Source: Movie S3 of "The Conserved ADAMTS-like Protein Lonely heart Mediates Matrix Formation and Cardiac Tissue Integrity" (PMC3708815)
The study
The authors study two Drosophila genes, one coding for an ADAMTS-like protein and the other (pericardin, prc) for a collagen found mainly around the heart, and examine heart structure and function in mutants of each.

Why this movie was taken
It is one of three heart beat recordings (wild type and one mutant of each gene). This one is a semi-dissected third-instar larva carrying prc MB03017 (a Minos transposon insertion in the prc locus) over the deficiency Df(3L)vin6. Single panel, greyscale transmitted light, no fluorescent marker described; upright microscope, 10x air objective, after 20 min of equilibration. Anterior is to the left. Frames were recorded at 80 per second; playback speed is not stated, and many frames in the file are repeats (about 399 of 1198 are distinct). No clock, scale bar or labels are visible in the frames supplied, and the paper does not point out individual structures in them.

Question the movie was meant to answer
What does the heart beat look like in this genotype, and how do the heart and its surroundings move?

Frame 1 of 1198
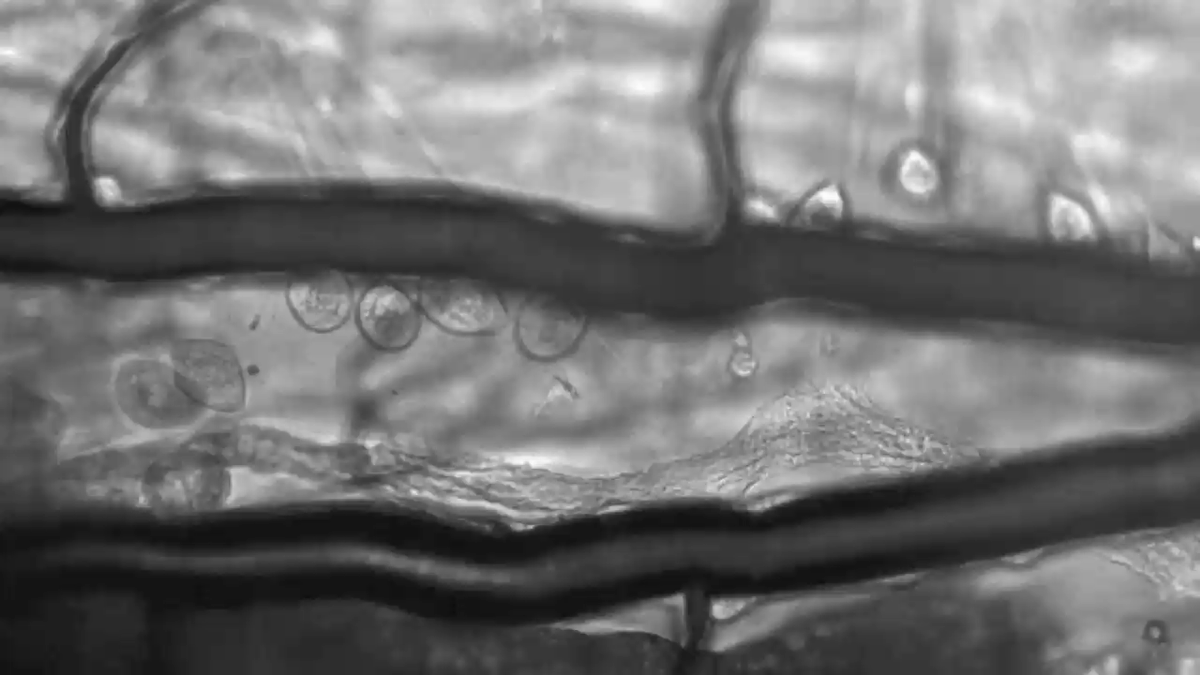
The larval heart is a muscular tube that pumps hemolymph forward along the dorsal midline. Paired cardiomyocytes enclose its lumen, pericardial nephrocytes flank it and filter hemolymph, and alary muscles and extracellular matrix suspend it from the body wall. Normally, contraction narrows the tube, and recoil of the muscle and its elastic suspension reopens it. Pericardin, a collagen-like protein, forms part of the network linking these tissues. This larva carries an insertion in prc over a deficiency that presumably uncovers the gene, so the recording tests how the heart beats and moves its neighbours when that network is impaired.

The anatomy already looks disordered. Between the two air-filled dorsal tracheal trunks, which appear dark because they scatter light, I cannot trace a straight, open, two-walled tube. Instead, a cellular cord hugs one trunk and continues into a wavy, fibrous sheet; this is probably the displaced or collapsed heart with its associated matrix or muscle. Large round cells, probably pericardial cells, sit apart from it, several of them beside the opposite trunk. That separation fits lost heart–nephrocyte adhesion, although dissection or a heart lying out of focus could contribute. One frame cannot reveal whether the cord contracts; its motion will test this identification.

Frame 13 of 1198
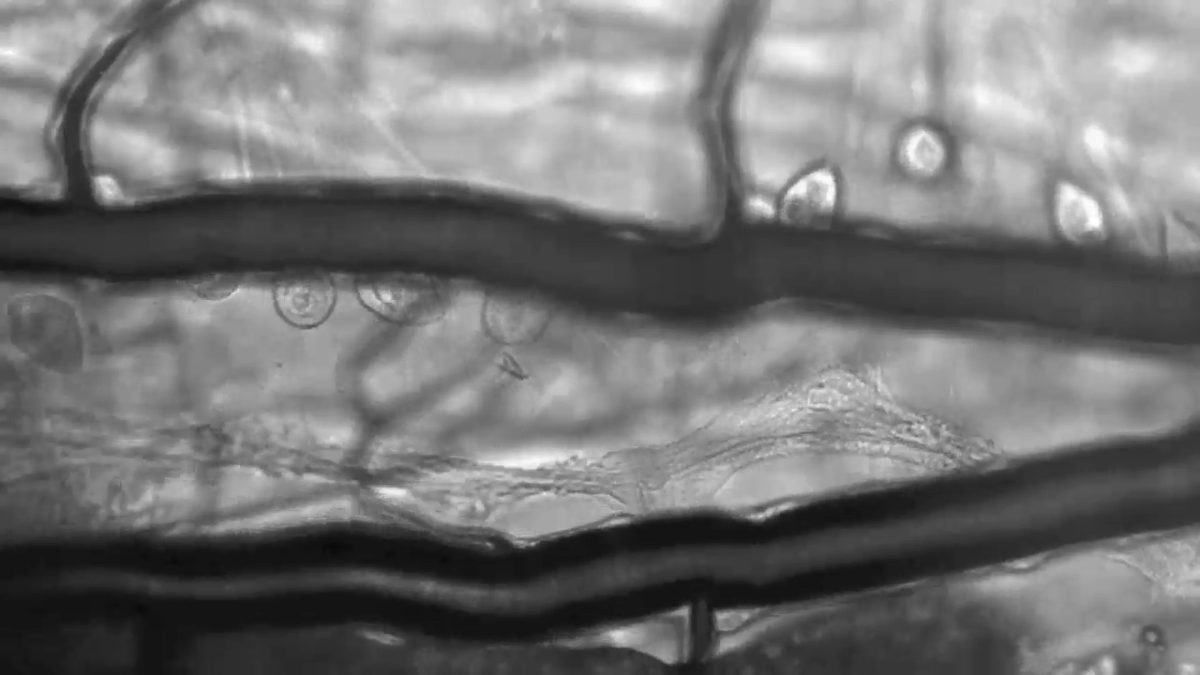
The tissue around the heart shifts forward in a rapid move that soon fades and even turns slightly back. The pericardial-like cells beside the cord travel furthest, some leaving view. The row along the opposite trunk follows by less toward the posterior, so its cells spread apart a little, and the posterior fibrous sheet advances least. A course that is fastest at the start and then decays fits elastic tissue returning from a posterior displacement at least as well as a fresh contraction anterior to this field, and this interval alone cannot separate the two.

The near trunk starts out bowed toward the cord and eases outward as the cord draws into thin strands and lifts off it, so cord and trunk are mechanically linked. The far trunk and the fine tracheal branches barely move, which argues against a whole-body twitch. The shared motion also revises my first reading: the displaced cells remain coupled to the moving tissue, probably through residual matrix, so their distance from the cord does not show complete detachment. I see no tube wall closing around a lumen. Reduced Pericardin could explain such loose suspension.

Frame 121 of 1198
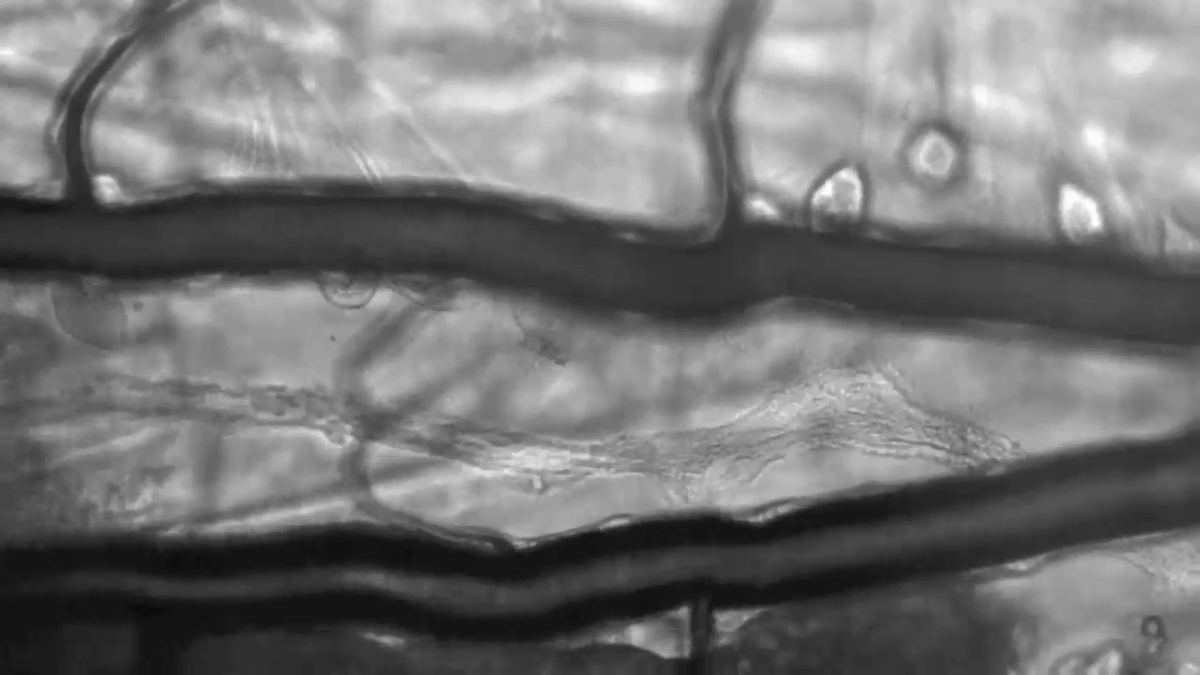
The tissue around the heart now makes two brief, nearly identical posterior jerks, and a third is just starting; these are probably heartbeats. After the forward shift relaxes, the large cells between the trunks shoot posteriorly by about three cell lengths within a few frames near frame 35, hold for about four frames, then return fast at first and slowly at the end. The same happens near frame 79, after a slow forward glide. A sharp stroke from a resting position, a short hold and a decaying return are what contraction and elastic relaxation should look like, and in the wild-type recording systole is likewise a brief pulse between longer rests.

The cord supports this reading. During each jerk it becomes straight and compact while the posterior sheet shortens and thickens, so it probably shortens under tension, pulling tissue toward its almost fixed posterior end, rather than hanging as a passive strap.

Cells beyond the far trunk follow, the most anterior by about one cell width and the most posterior hardly at all, so lateral tissue is still coupled. The far trunk and fine tracheae stay put. No lumen opens or closes; such long lengthwise excursions fit a collapsed, poorly anchored heart.

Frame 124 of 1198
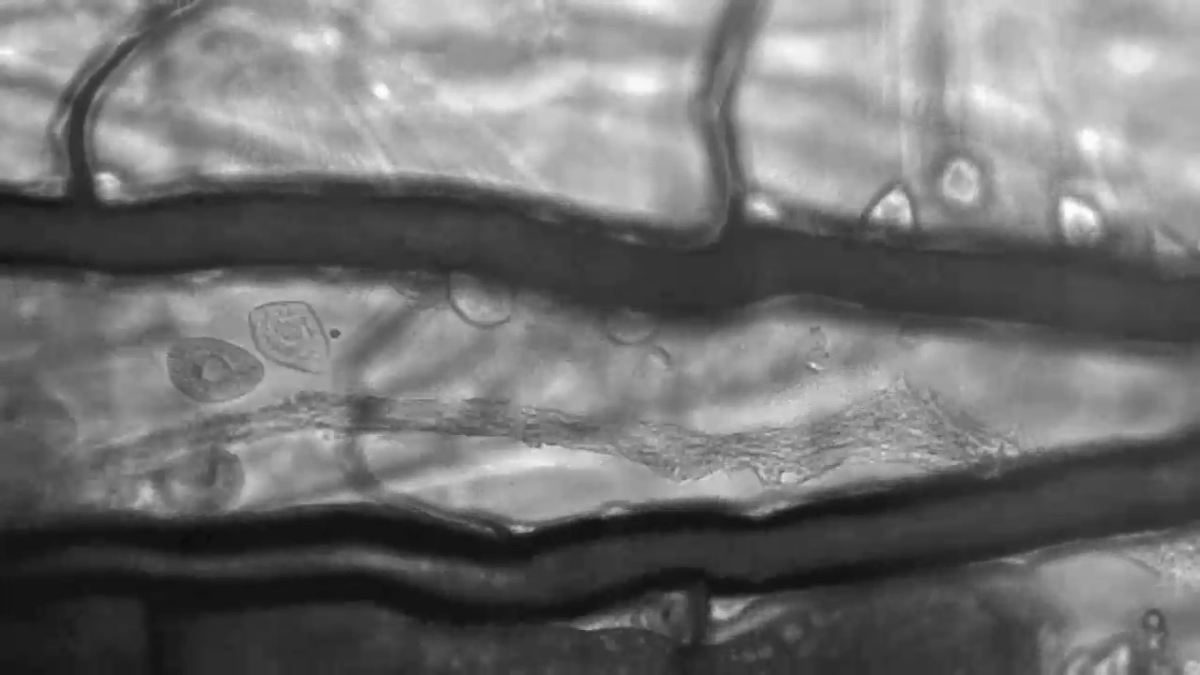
The heart is probably contracting: the third posterior jerk is under way, about 45 frames after the second. Large pericardial-like cells shoot posteriorly into view on both sides of the cord, fast enough to cross more than a cell length in this short interval. Cells beyond the far trunk travel less, and the most posterior of them hardly move, repeating the earlier gradient.

The cord helps show the direction of force. As its anterior part comes back toward the nearly fixed posterior end, it does not go slack: it straightens and draws its strands together, and the posterior sheet begins to thicken. A strap pushed from the front should buckle, whereas one that shortens under its own tension should stay straight, so the cord is probably a collapsed heart contracting along its length, or tissue tightly joined to one. The near trunk bows inward at the same moment, so the same pull reaches the side. A granule keeps pace with one of the moving cells, supporting a shared residual matrix.

I still see no lumen opening or closing; reduced Pericardin is a plausible reason for this large lengthwise swing.

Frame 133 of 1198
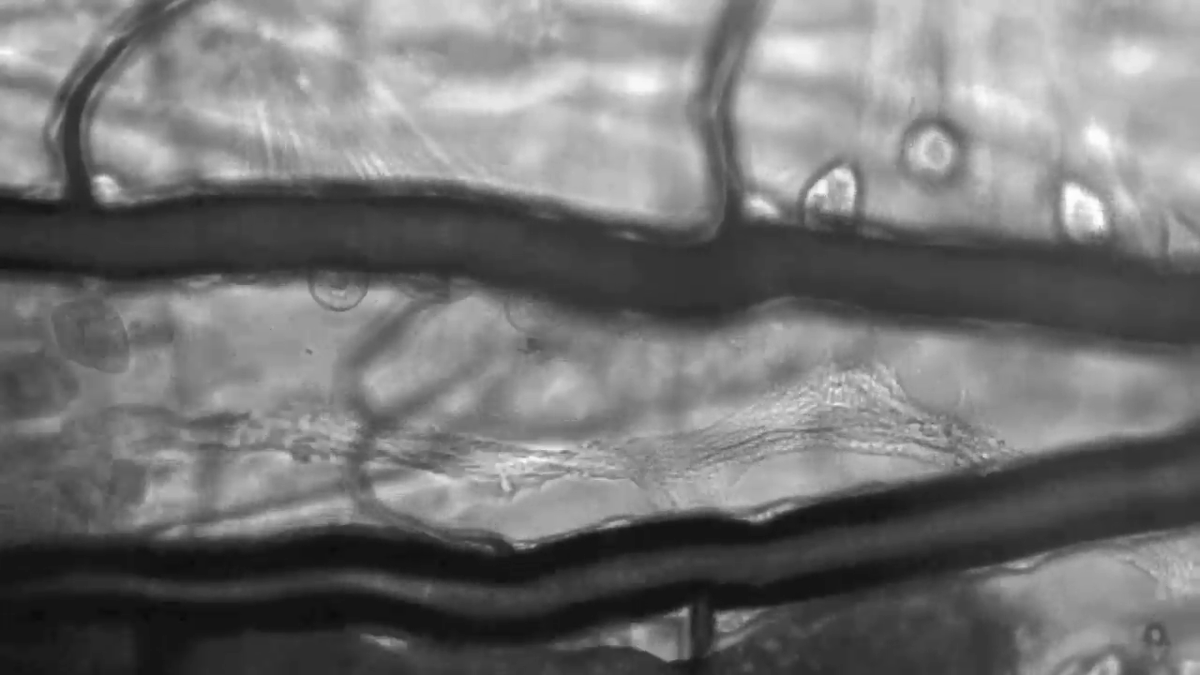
The heart has finished its contraction and is relaxing. The pericardial-like cells hover at the posterior extreme for a few frames, then slide anteriorly, covering most of the distance at once and slowing as they near their resting place. A short plateau followed by such a decaying return fits muscle letting go and stretched attachments pulling the tissue back, so the forward motion here needs no new contraction ahead of this field.

The return is graded as the jerk was. The cells between the trunks travel furthest, the more anterior of the cells beyond the far trunk follows by much less, and the most posterior one hardly moves. Fine fibres crossing the body wall swing anteriorly with them; they are probably alary muscle or matrix, whose elasticity could supply the restoring force. The near trunk, bowed inward during the jerk, eases back out.

The cord lengthens again, its compact bundle loosening into separate strands as the posterior sheet flattens and thins. No paired walls move apart, so refilling of a lumen cannot be seen. Reduced Pericardin probably permits this large swing.

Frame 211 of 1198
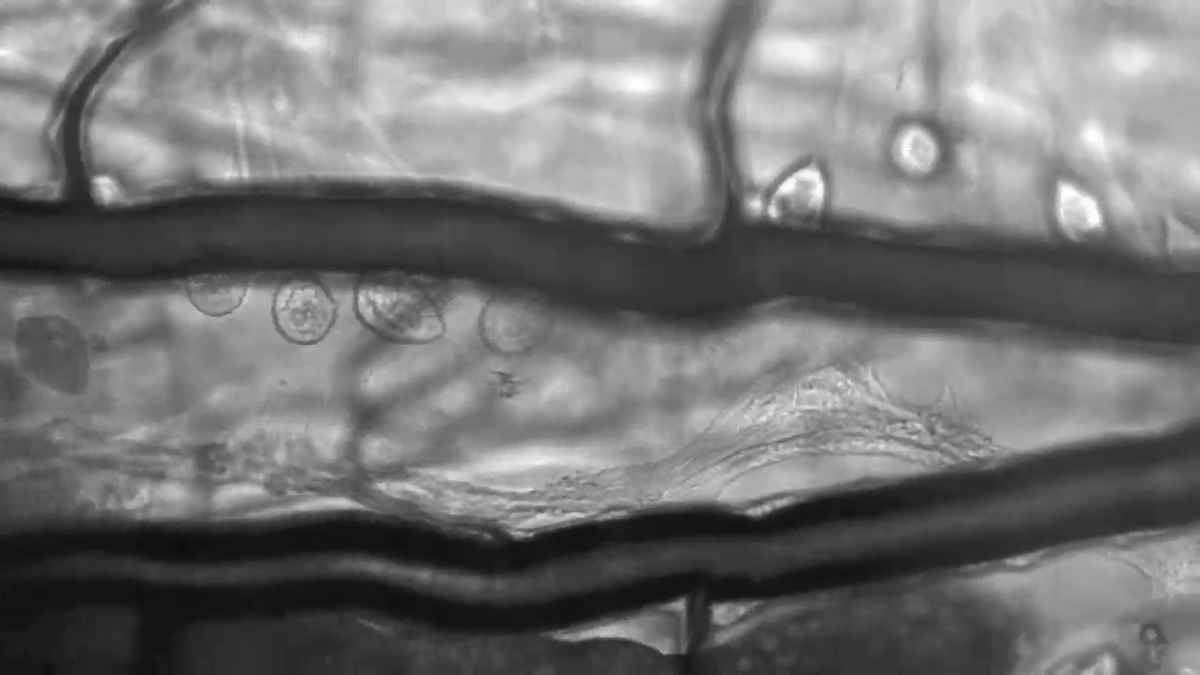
The heart gives a fourth beat, and a slower movement of a different kind follows it. The tissue first settles, with a small forward and sideways drift midway. Near frame 169, about 44 frames after the previous beat, the large cells jerk posteriorly by roughly three cell lengths, hold briefly, and relax by about frame 187. With the interval almost constant, a regular pacemaker is the likeliest origin.

At the posterior extreme the cord is short, compact and fairly straight and the posterior sheet is bunched, so shortening of the cord itself probably drives the jerk. After the beat, the tissue glides anteriorly past its resting place over many frames. A row of pericardial-like cells emerges from beneath the far trunk, keeping its spacing, so these cells are probably linked by residual matrix. The cord's strands spread and sag against the near trunk, which bows slightly inward. This slow glide goes the opposite way to the beat and is much smaller, so body-wall, alary or gut muscle is as likely a source as the heart.

Cells beyond the far trunk move less. Impaired Pericardin could explain weak restraint both lengthwise and sideways.

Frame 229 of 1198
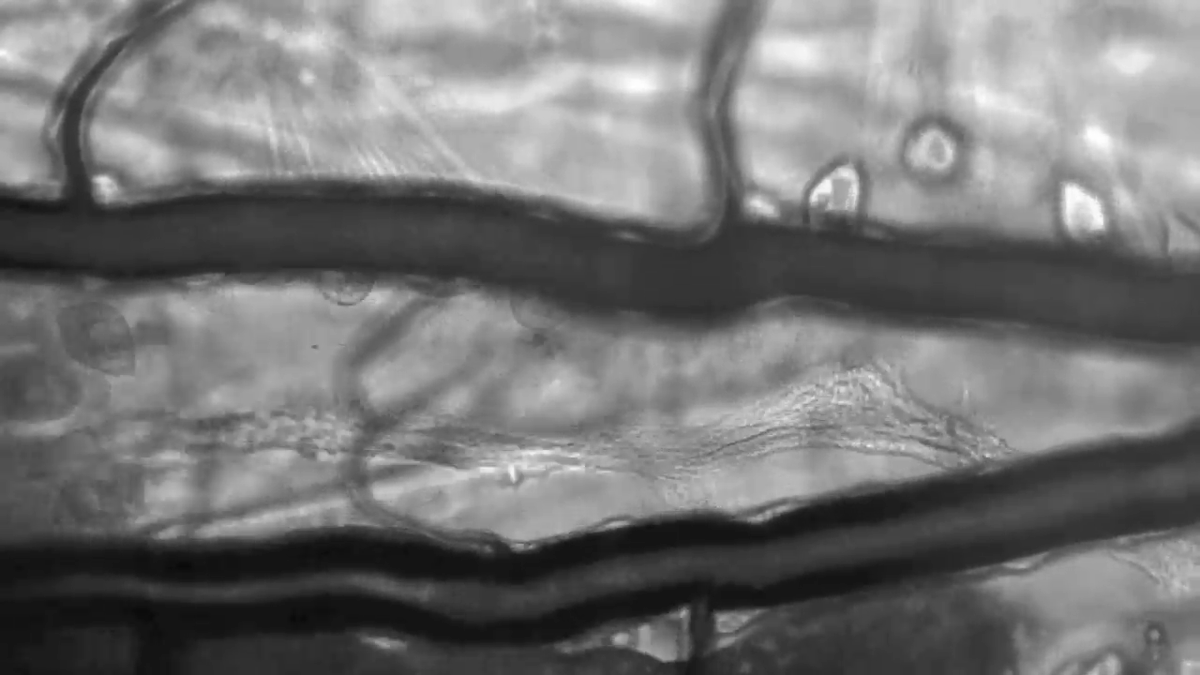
The heart beats again while its surroundings are still drawn forward. The slow forward load peaks first, with the row exposed and the cord pressed toward the near trunk. Then, about 50 frames after the previous beat, the pericardial-like cells sweep posteriorly in a few frames, pause, and move back anteriorly, ending short of where they started. They stop near the usual rest position, so the forward load has gone too. The fast stroke is probably systole and the slower, decaying return relaxation; again the cord becomes compact and straight, without an opening lumen.

The tissue also shears. At the turnaround, cells on the far side of the cord already head anteriorly while the cell beside the near trunk still drifts posteriorly, so force probably spreads through compliant links with some delay, not through one stiff sheet.

The near trunk is bowed inward most during the jerk and eases outward as the tissue relaxes, supporting a mechanical link to the cord. The far-trunk row slips beneath its trunk, while cells and fine fibres beyond it swing posteriorly by less. Weakened Pericardin-dependent restraint could permit this loose, uneven motion.

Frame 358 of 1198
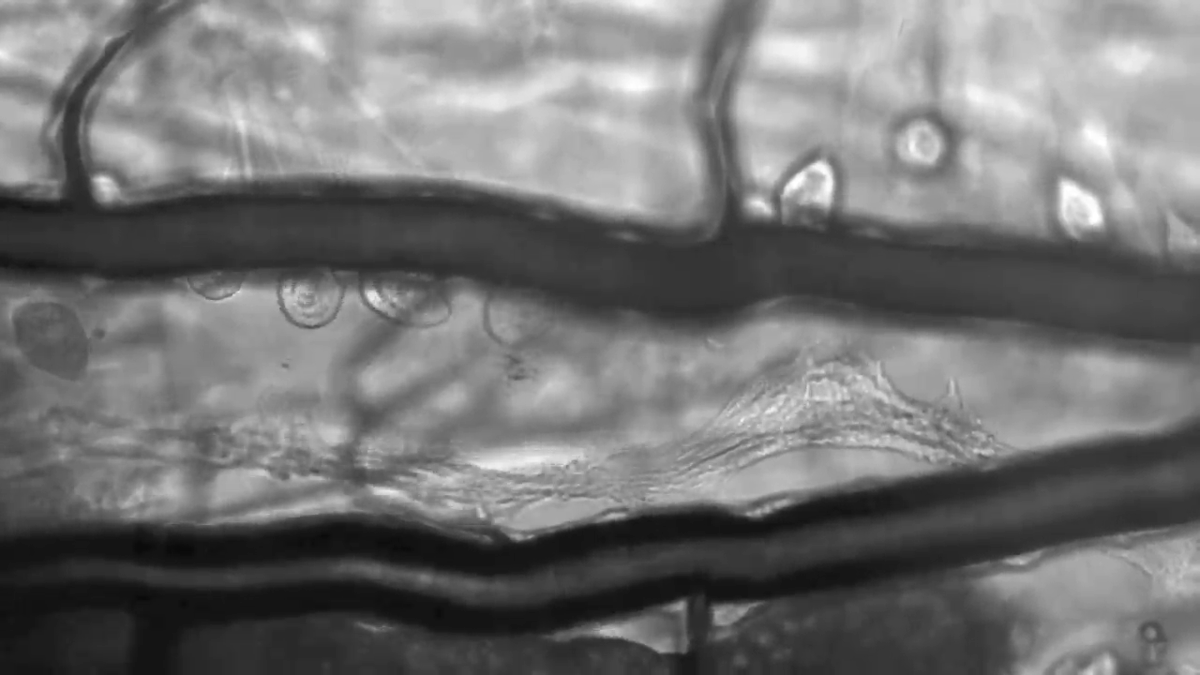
The heart has apparently stopped jerking: after five beats 44 to 50 frames apart, at least two more were due in this interval and none comes. The cord stays extended and no large cell is thrown posteriorly, so the beat is probably pausing rather than weakening gradually.

What remains is the slower forward movement. After a long still period, the tissue is drawn anteriorly and inward to a small peak near frame 287, returns almost completely, and is drawn forward again, further, in the current frame. Each time, the far-trunk row slides out together, the near trunk bows inward and the cord sags toward it. These waves continue without the beat, are slower and go the other way, so muscle other than the contracting heart tube, such as body-wall, alary or gut muscle, is a likelier source. Cells beyond the far trunk follow in step, by less toward the posterior.

The cord's granular part lengthens and slides past a fine, probably tracheal, branch that hardly shifts, while its posterior end holds, as passive stretching would predict. I see no lumen change; weak Pericardin-dependent support remains a plausible cause of the looseness.

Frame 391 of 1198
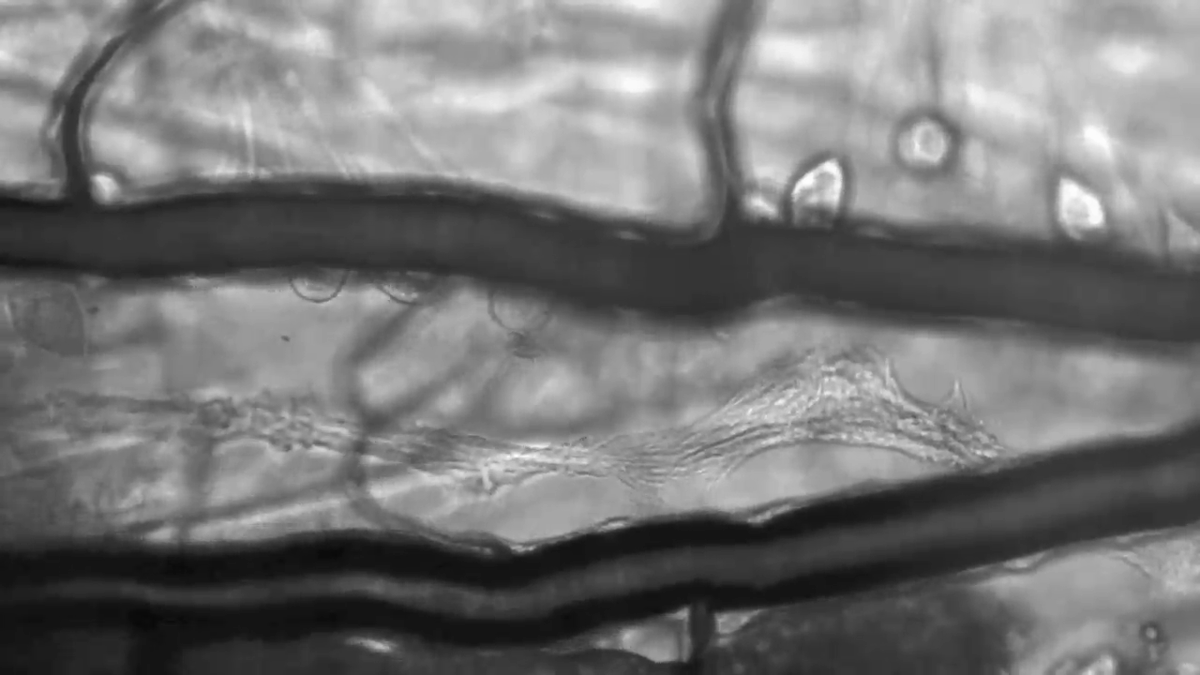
The slow pull on the heart's surroundings peaks, holds briefly, then releases, with a large sideways part, and still no posterior jerk interrupts it. The far-trunk row slides out further, moves slightly anteriorly and lingers, then slips back beneath its trunk and posteriorly, quickly at first and then more slowly. That fits a contraction plateau followed by elastic recoil, in a muscle acting over more frames than the heart's own jerks.

The cord sags against the near trunk at the peak, then lifts off and straightens as the trunk eases outward, exposing the tracheal branch between them. A strap pulled only from the front should straighten under load, so a lateral force, perhaps through alary fibres or matrix, also draws cord and trunk together. During release the large anterior cell blurs while the cord sharpens, suggesting movement in depth as well.

Cells beyond the far trunk follow the same cycle with smaller shifts, and the cord's posterior end holds. I still see no lumen change. Poor sideways restraint is compatible with reduced Pericardin, but does not prove it.

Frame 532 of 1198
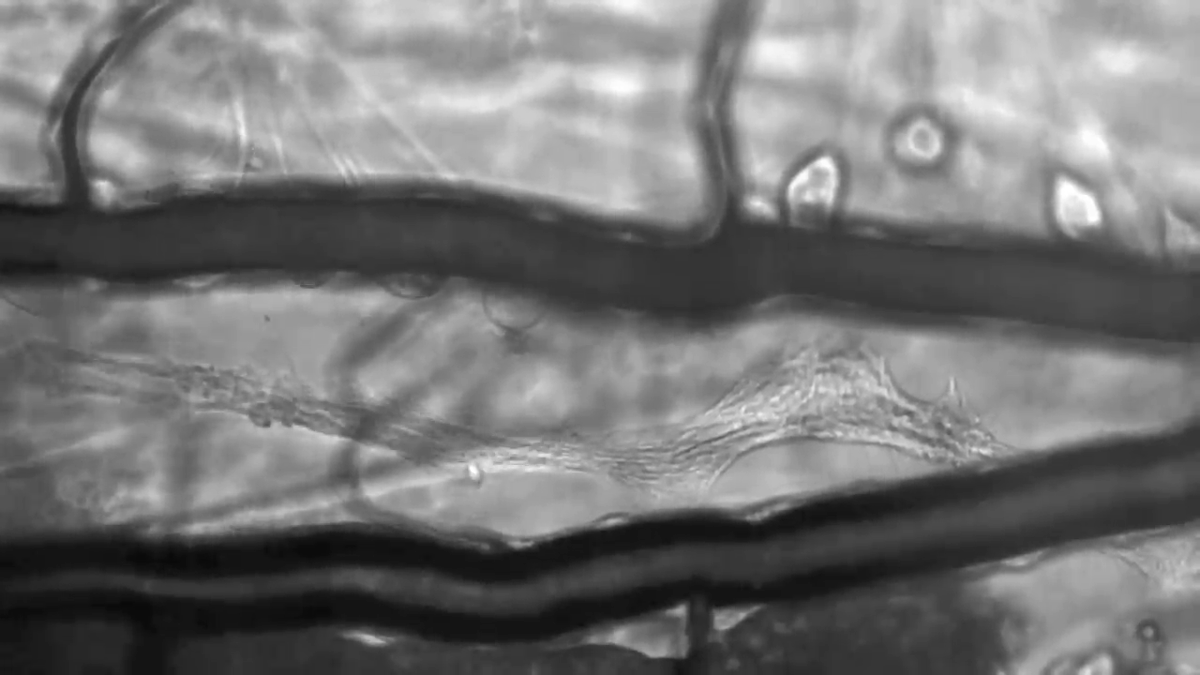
The heart's surroundings take one small forward and inward stroke and then fall almost still, while the beat stays absent. In the stroke the far-trunk row slides a little further out and the near trunk bows inward. The cord then swings off the near trunk toward the midline and the row slips beneath its own trunk. From about frame 440 onward the tissue only wavers, the quietest stretch so far, ending with a slight sideways return as the row begins to reappear.

This quiet matters: the trunks and most cells sit at one resting position with no jerk for several of the earlier cycle lengths, so the heart is probably arrested, not beating out of sight. Between beats the cord runs straight to its posterior end, and the granule stays somewhat forward of where it began, so some lengthwise tension may persist in the resting cord. Because the sideways load has gone, at least two force directions act here, perhaps a standing axial tension and alary or body-wall muscle across it.

I still see no lumen change. Weak Pericardin-dependent bracing is only a plausible reason for this loose position, and the arrest could also reflect the preparation.

